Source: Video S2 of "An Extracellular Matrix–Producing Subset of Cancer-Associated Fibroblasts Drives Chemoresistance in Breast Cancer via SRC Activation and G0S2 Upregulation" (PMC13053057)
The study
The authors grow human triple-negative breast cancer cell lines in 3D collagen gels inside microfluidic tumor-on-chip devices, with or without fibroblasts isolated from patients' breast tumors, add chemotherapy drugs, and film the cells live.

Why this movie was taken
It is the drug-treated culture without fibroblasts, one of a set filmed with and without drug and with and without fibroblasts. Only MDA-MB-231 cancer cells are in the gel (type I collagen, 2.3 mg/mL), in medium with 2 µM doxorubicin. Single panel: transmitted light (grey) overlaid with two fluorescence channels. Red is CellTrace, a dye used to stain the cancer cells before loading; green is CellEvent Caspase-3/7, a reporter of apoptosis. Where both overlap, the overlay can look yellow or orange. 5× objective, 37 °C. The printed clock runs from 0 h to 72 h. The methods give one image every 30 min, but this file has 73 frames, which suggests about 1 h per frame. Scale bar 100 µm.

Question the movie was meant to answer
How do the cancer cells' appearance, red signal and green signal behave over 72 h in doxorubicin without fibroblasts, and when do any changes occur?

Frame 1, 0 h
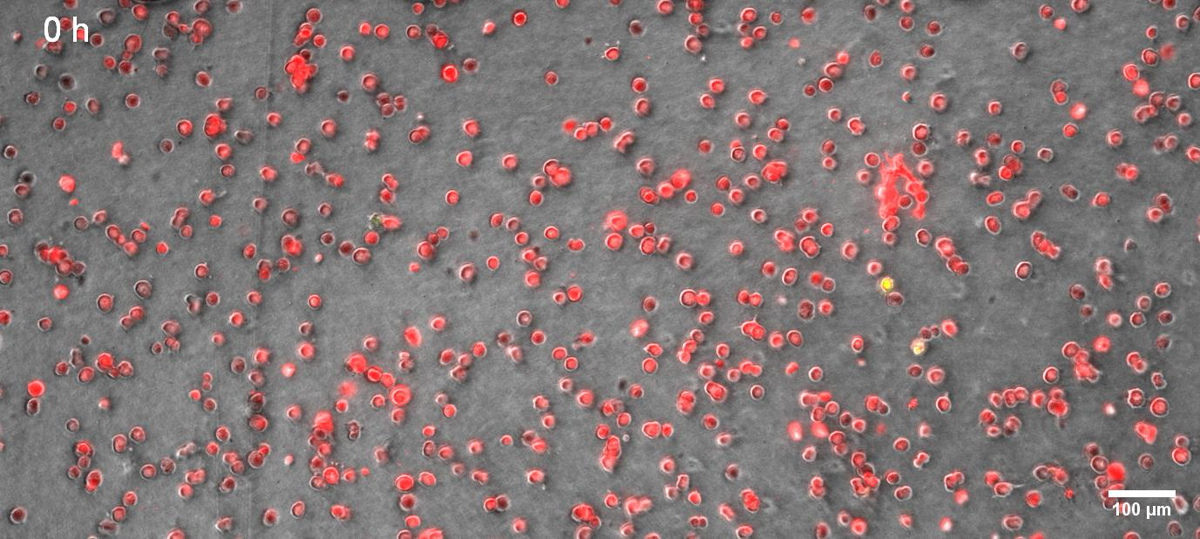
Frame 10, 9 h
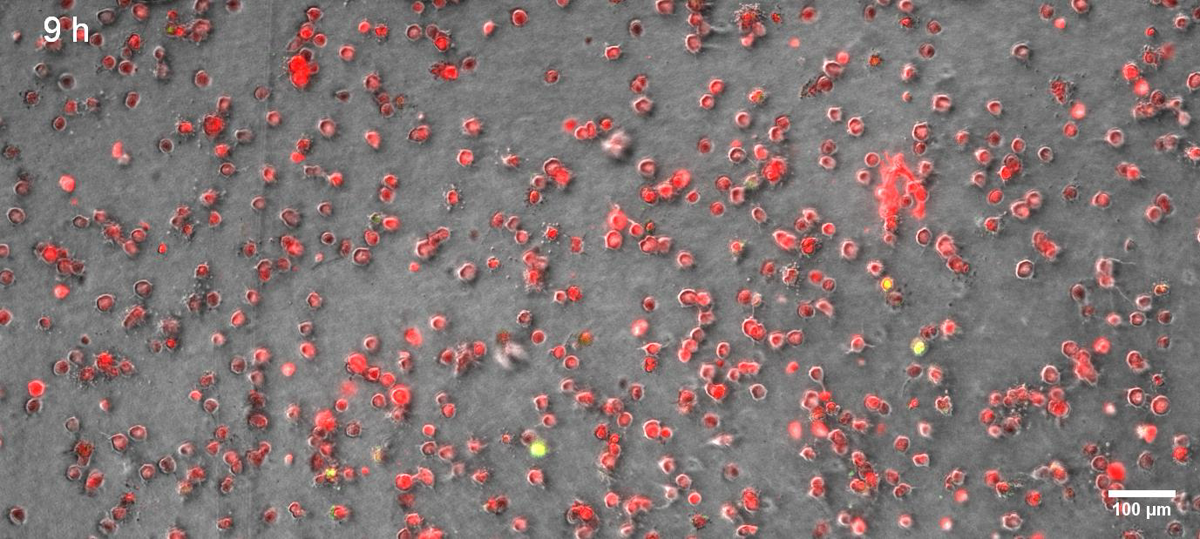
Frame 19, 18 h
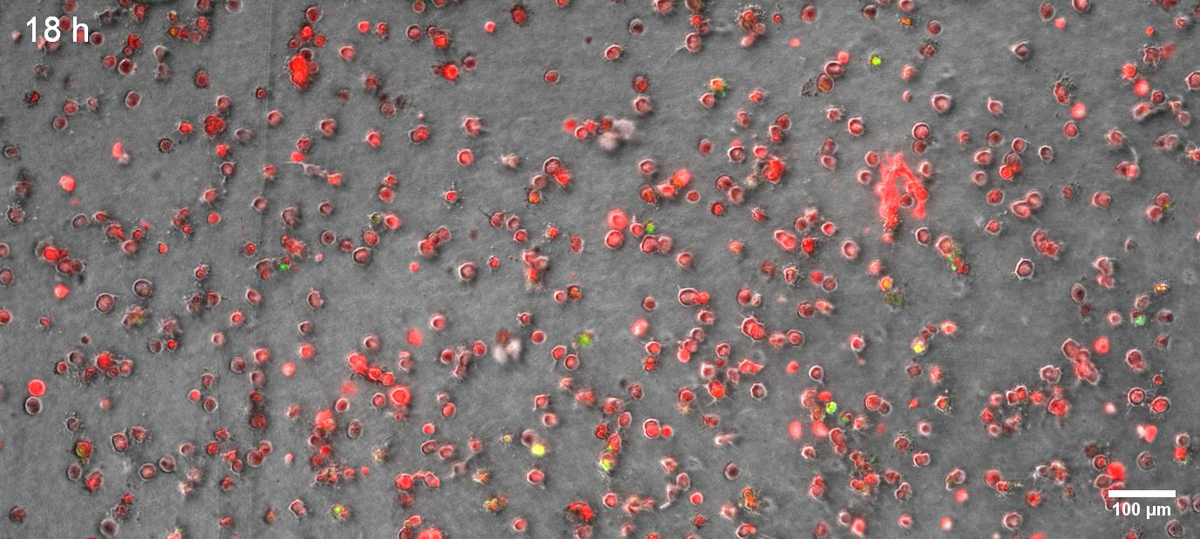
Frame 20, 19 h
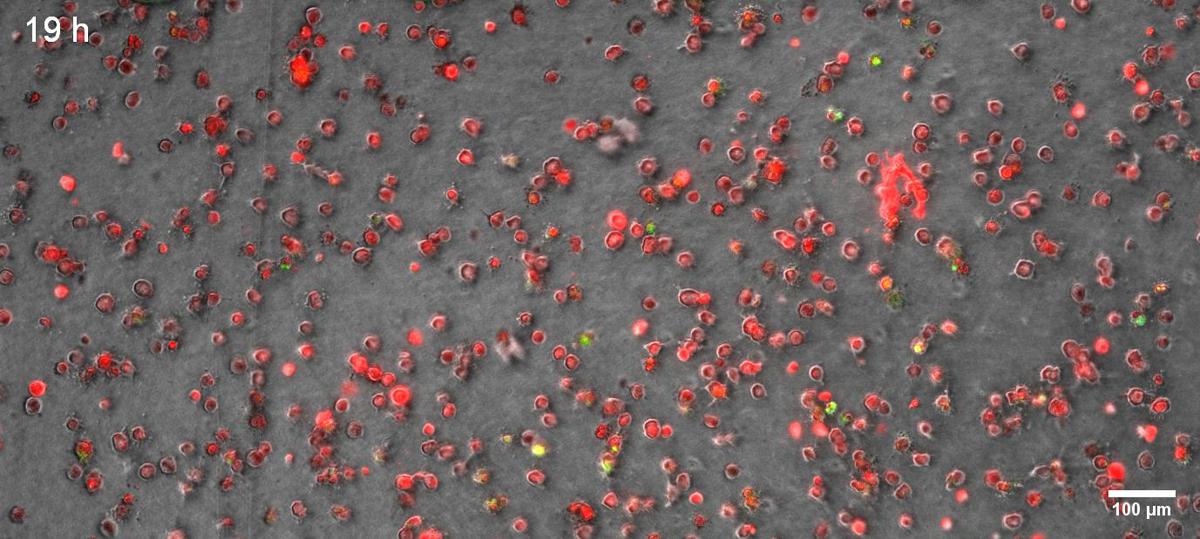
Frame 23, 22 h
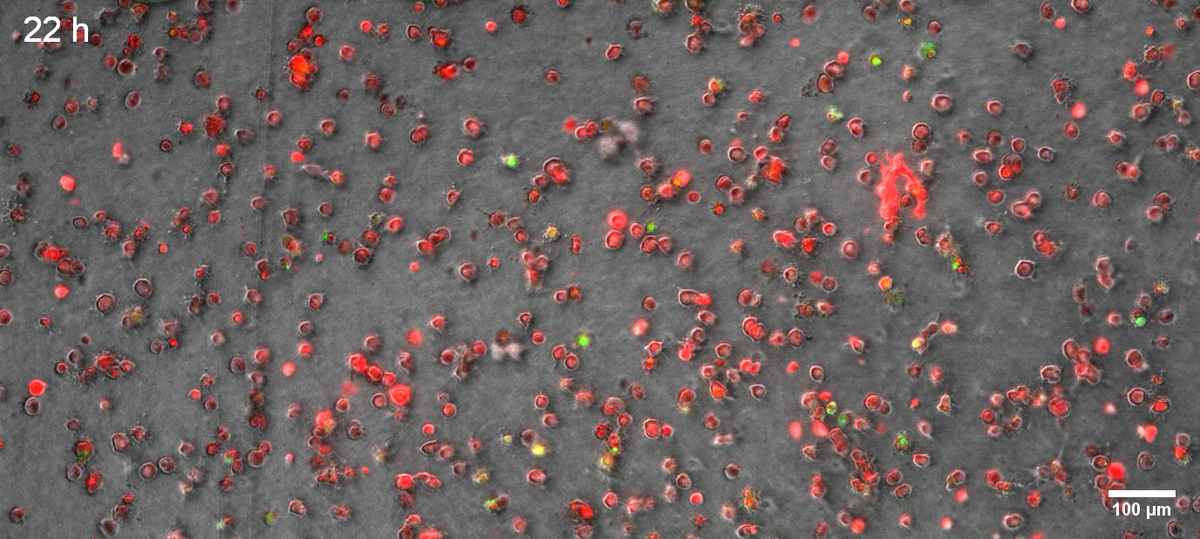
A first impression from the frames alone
A spread, shape-changing cell stays active for about two days in doxorubicin, then shrinks and appears to become CellEvent-positive around 65–67 h. Seen: almost all in-focus cells stay round and fixed, but this cell is pale and lobed and changes outline repeatedly from about 2 h to about 43 h. It then becomes smaller. From about 65 h a CellEvent-positive body occupies its position, and it is bright by 68–72 h. The second pale cell also keeps an irregular, changing outline for tens of hours. Inference: these cells may touch a different surface, such as the chip wall or gel edge, or belong to a pre-spread state. Adhesion and spreading may delay doxorubicin killing. Known: integrin adhesion can support survival of drug-treated cancer cells. If real, drug response varies with adhesion state inside a culture with no fibroblasts. Identity across the blurred frames is not certain.

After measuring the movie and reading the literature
Two shape-changing cells in doxorubicin, fate ordinary
In one drug-treated gel of mostly round, fixed cancer cells, two cells keep spreading and pulling back for about two days; at one of them a body then signals apoptosis at about 60-66 h, which is not unusually late for this culture, so whether spreading protects cells cannot be told from this movie.

What cannot be shown comes first. One focal plane says nothing of wall contact or adhesion, and the test of whether active cells die later gave a mixed answer.

What is seen: in one movie, two of about 450 marked start positions hold cells that change outline for about two days. Cell A begins as an in-focus, red, crescent-shaped cell, spreads and blurs from about 3 h, has two lobes at about 18-34 h, draws together by about 46 h, and ends as a small red body beside a colourless ball. Cell B is irregular and two-lobed to about 43 h and changes in smaller form later. A blind scan ranked both above every other site but the clock. Drift is at most 1.4 px and neighbours stay sharp. A few other protrusive cells are in focus, so A and B are extremes rather than the only active cells.

The red body at A is followed from 47 h and itself turns green: faint at about 60-61 h, plain by 65-66 h. The link to the earlier two-lobed object is probable, but one cell, a pair or a division cannot be told apart. B's own death is not established. The paleness is mostly geometry: red started within the population range and partly returned on contraction.

Is the death late? At the main threshold 55% of 441 positions were green before A and 44% later or never; a stricter threshold puts 40% before A. That is ordinary. Among 408 sites negative at 15 h, the six most changing were all negative at 60 h against 49% overall (p = 0.013), which favours protection; but the cut was post hoc, it is p = 0.31 with a stricter threshold, A and B alone give p = 0.24, and the top 40 show 14 negative. Field-wide, more early change went with earlier green (rho -0.29), a trend confounded by blebbing and neighbours. Protection is neither shown nor excluded.

Untreated S1 has plainly protrusive MDA-MB-231 cells, so retained normal behaviour is the simplest account. The blurred two-lobed form was not matched among viewed sites of S1, S5 or S9; S4 was not tested.

The source paper treats cancer cells as static and plots population survival, or fate against fibroblast distance. The nearest opened paper already shows less doxorubicin apoptosis with larger spread area in this line in 2D. What remains is a small live description, of low interest without z-stacks and more cells.

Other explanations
1. Spreading or adhesion delays killing: about 15%. For: at the main threshold the 6 most changing of 408 sites still negative at 15 h were all negative at 60 h, against 49% of all (one-sided p = 0.013; top 4, p = 0.057; top 2, that is A and B alone, p = 0.24), and some are visibly protrusive cells. Spread area lowers doxorubicin apoptosis in 2D. Against: the top-6 result was chosen after looking and many cut-offs were tried; it is 5 of 6 (p = 0.04) with a looser and 5 of 6 (p = 0.31) with a stricter threshold; it is gone by the top 10 (6 of 10, p = 0.35) and top 40 (14 of 40, p = 0.98). Over the whole field more early change went with earlier green (rho -0.29; -0.16 to -0.26 within position strips at that landmark). That trend is confounded by blebbing, debris and neighbours and measures change, not adhesion. Neither direction is proved; being active may also simply mark cells not yet dying.
2. Two cells or a division, not one cell: about 40%, compatible with the best explanation. For: two lobes, separate rounding at 35 h, two unlike bodies later. Against: lobes look joined before and after.
3. The late green body came from another cell: about 10%. Against: the red body is followed from 47 h and turns green itself. Link before 47 h is open.
4. Pure focus drift: under 3%; neighbours stay sharp.
5. Contaminating stromal cell: about 5%; red from frame 1.

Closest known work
Nearest: PMC9323815 (opened, passages): MDA-MB-231-Luc on micropatterns; doxorubicin apoptosis falls with larger spread area, not with elongation. Same line and drug; differs in being 2D, with imposed shape and an endpoint TUNEL assay. It already states the general idea; what is left as new is only a two-cell live description in 3D, without proof of protection.
PMC8034728 (opened, passages): same kind of chip, line, collagen and caspase reporter with 1 µM doxorubicin; measures death kinetics and spatial links, no shape in passages read.
PMC6923425 (opening of abstract only): collagen adhesion promotes leukaemia resistance to doxorubicin.
PMC11327030 (opening of abstract only): 3D culture and mesenchymal-amoeboid change in MDA-MB-231; no drug in the part seen.

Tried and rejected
Drift and duplicate frames: negative. Green at 19-22 h in A's box: a neighbour. Intrinsic lack of CellTrace: rejected for A. Static pale spots in S2 and S1: no shape change, not matches. S9 top sites: mostly round cells wobbling, no match. Late-death test by activity rank: mixed, six-site excess against a field-wide opposite trend, so no conclusion. My first-draft reading that the test simply went against protection was too strong and is withdrawn.

